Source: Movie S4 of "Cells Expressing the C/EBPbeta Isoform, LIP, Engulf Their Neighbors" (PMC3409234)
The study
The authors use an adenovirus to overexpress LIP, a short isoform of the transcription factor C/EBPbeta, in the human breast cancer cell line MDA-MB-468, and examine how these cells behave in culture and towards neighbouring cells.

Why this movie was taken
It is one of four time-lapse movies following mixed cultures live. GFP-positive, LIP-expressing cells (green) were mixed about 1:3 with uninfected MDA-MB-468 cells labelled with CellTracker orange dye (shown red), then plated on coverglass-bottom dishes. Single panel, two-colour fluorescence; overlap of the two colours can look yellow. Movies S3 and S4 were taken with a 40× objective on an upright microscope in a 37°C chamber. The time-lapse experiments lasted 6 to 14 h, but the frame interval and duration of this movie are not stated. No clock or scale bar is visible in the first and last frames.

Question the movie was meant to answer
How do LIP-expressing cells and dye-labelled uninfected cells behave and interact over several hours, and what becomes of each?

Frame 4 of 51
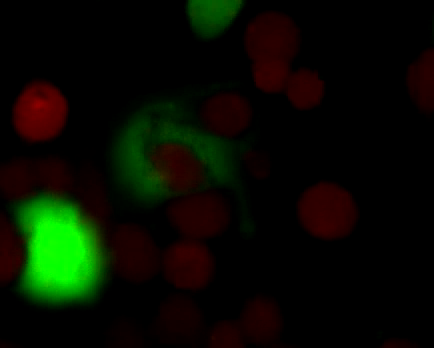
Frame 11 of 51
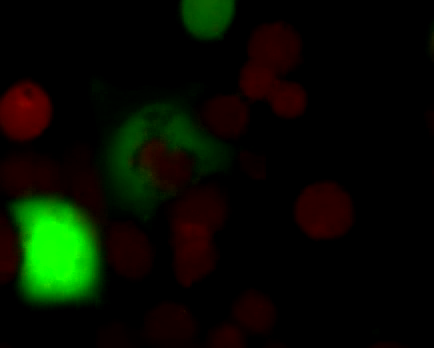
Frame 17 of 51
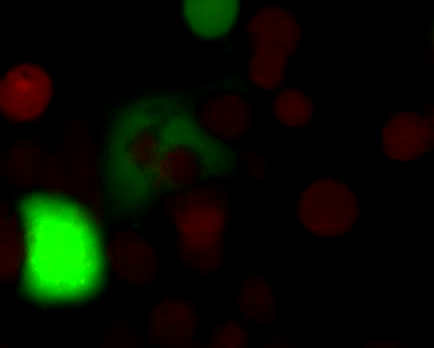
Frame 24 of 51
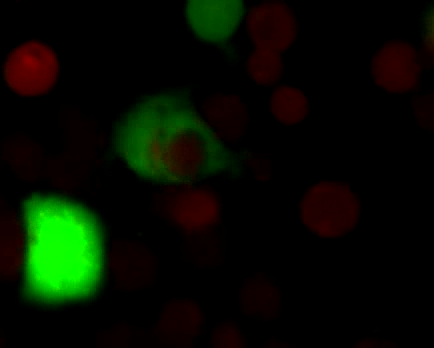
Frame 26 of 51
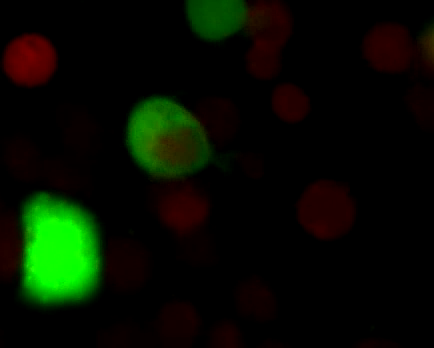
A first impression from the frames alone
An enclosed cell is pinched into two bridged bodies, then comes back together. Seen: the inner cell goes from oval (frames 1-8) to lobed (9-12) to two rounded dye-labelled masses (13-17). The smaller mass sits in its own unlabelled space, and dye continues between them. From 18 the smaller mass narrows, gains mixed signal and rejoins the larger, forming one zone by 25-26. Established: live cells inside entotic vacuoles can move, bleb and sometimes divide. Inference: a reversible lobe pushed into free vacuole space fits best. Reversibility argues against completed division or fragmentation, and suggests the cargo was alive until about frame 23. A failed cytokinesis, or two stacked inner cells, remains possible.

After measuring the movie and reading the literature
Swallowed body splits in two; reunion not shown
In one cannibal cell, a dyed body that first looks like one oval cell becomes two lumps in separate pockets; neither that it was a single cell nor that the lumps later rejoined can be shown from this movie.

A spread, green LIP-expressing cell holds dyed cargo in its centre. The first reader saw the cargo pinch into two bridged bodies and rejoin, and read this as a live cell making a reversible lobe. This is one event in one host.

Three tests the reading needs come first. Dye continuity failed as evidence: the bridge is 0.76-0.84 of the weaker lobe's brightness, but touching separate red cells elsewhere in the field give 0.80-0.95. Reunion is unresolved. Viability and cell number cannot be tested, as nothing marks death, membrane or DNA.

The split itself is real. The cargo is one oval until about frame 8, lobed by 9-12, and two masses in two GFP-free pockets by 13-17. Both channels change together while a neighbouring cell stays sharp.

The return is different from the description. GFP at the lowest pass between the pockets rises from 0.10 of host level at frame 12 to 0.62 at 17 and 0.89 at 23. The small pocket fills with green while the dye there persists, holding 22-38% of cargo red with no steady drain. Thus, through frame 23, the pockets do not visibly reopen into one; host cytoplasm seems to come to lie over the small mass. Against my reading, by frames 24-25 no separate barrier can be measured, and the larger pocket may gain some volume, so rejoining is not excluded. The single zone at 25-26 appears as the host rounds and red rises across it, hiding any boundary.

The reader's steps from reversibility to living cargo, and against division, therefore lack support.

What was the cargo? Its dye and area match one ordinary neighbour, which favours one lobed cell. Yet the legend says this host has two labelled cells, though the second could be a neighbour that later parts from it. The authors' own confocal series is telling: the one round inclusion resolved there has two nuclei with a membrane-stained line between, although it is called 'a target cell'. Fig 6c also shows two inner cells. I lean to two small cells lying together, perhaps sisters, that move apart (42%), barely ahead of one lobed cell (35%).

In Movie S3, the only comparable live case, the cargo stays one body until expelled. The nearest paper opened, PMC5624876, describes several inner cells per host, deforming cargo and rounding hosts. Only the detailed time course of this one split remains new. A z-stack series with membrane and DNA labels in the dyed cells would settle it.

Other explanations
1) One inner cell squeezed or lobed, with or without rejoining (the reader's view, widened): about 35%. For: one cell's worth of dye and area; S3's cargo takes a necked shape while leaving; barrier gone at 24-25 allows reunion; big pocket may gain some volume. Against: bridge is not diagnostic; small mass keeps its dye without steady drain; two-cell evidence above. 
2) Breakdown of dying cargo into pieces: about 10%. For: extra dyed peak and small third pocket at frames 15-16, later host-wide red. Against: large mass stays smooth and round. 
3) Division or failed cytokinesis in view: about 8%. For: inner cells are known to divide; without proven reunion, completed division is not excluded. Against: unequal parts, no clear mitotic rounding, no DNA label. 
4) Focus or compression artefact: about 5%. Against: red and green change together; far-right cell stays sharp.

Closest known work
Nearest: PMC5624876 (opened), MCF7/A431 entosis: one to four inner cells per host; inner cell rounds, shrinks, protrudes and becomes irregular while the host rounds; exit in 4 of 13. Same: changing cargo and host rounding. Differs: hourly images; no split into two pockets in the passages read. 
PMC9102690 (opened; review): inner cells can live, escape (12-18%) or divide inside (9% MCF7, 0.8% MCF10A). 
PMC5505699 (opened): mitotic entosis, including both daughters entering one host; relevant to sister cells, but entry is not filmed here. 
PMC3409234 (source, opened). 
Left as new: only the detailed time course of one inclusion separating into two pockets.

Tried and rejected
Red bridge as proof of continuity: failed against touching separate cells. My own claim of a lasting partition to frame 25: withdrawn, barrier is 0 at 24-25 with fixed scaling (a check was scaling-dependent). Full stacking of two normal cells. General defocus, repeated frames, GFP bleed-through. Lobe dye totals at frames 9-14, watershed unstable. Timing: S3's clock suggests about 6 min per frame there; applying that to S4 is a guess. Searches found nothing closer.

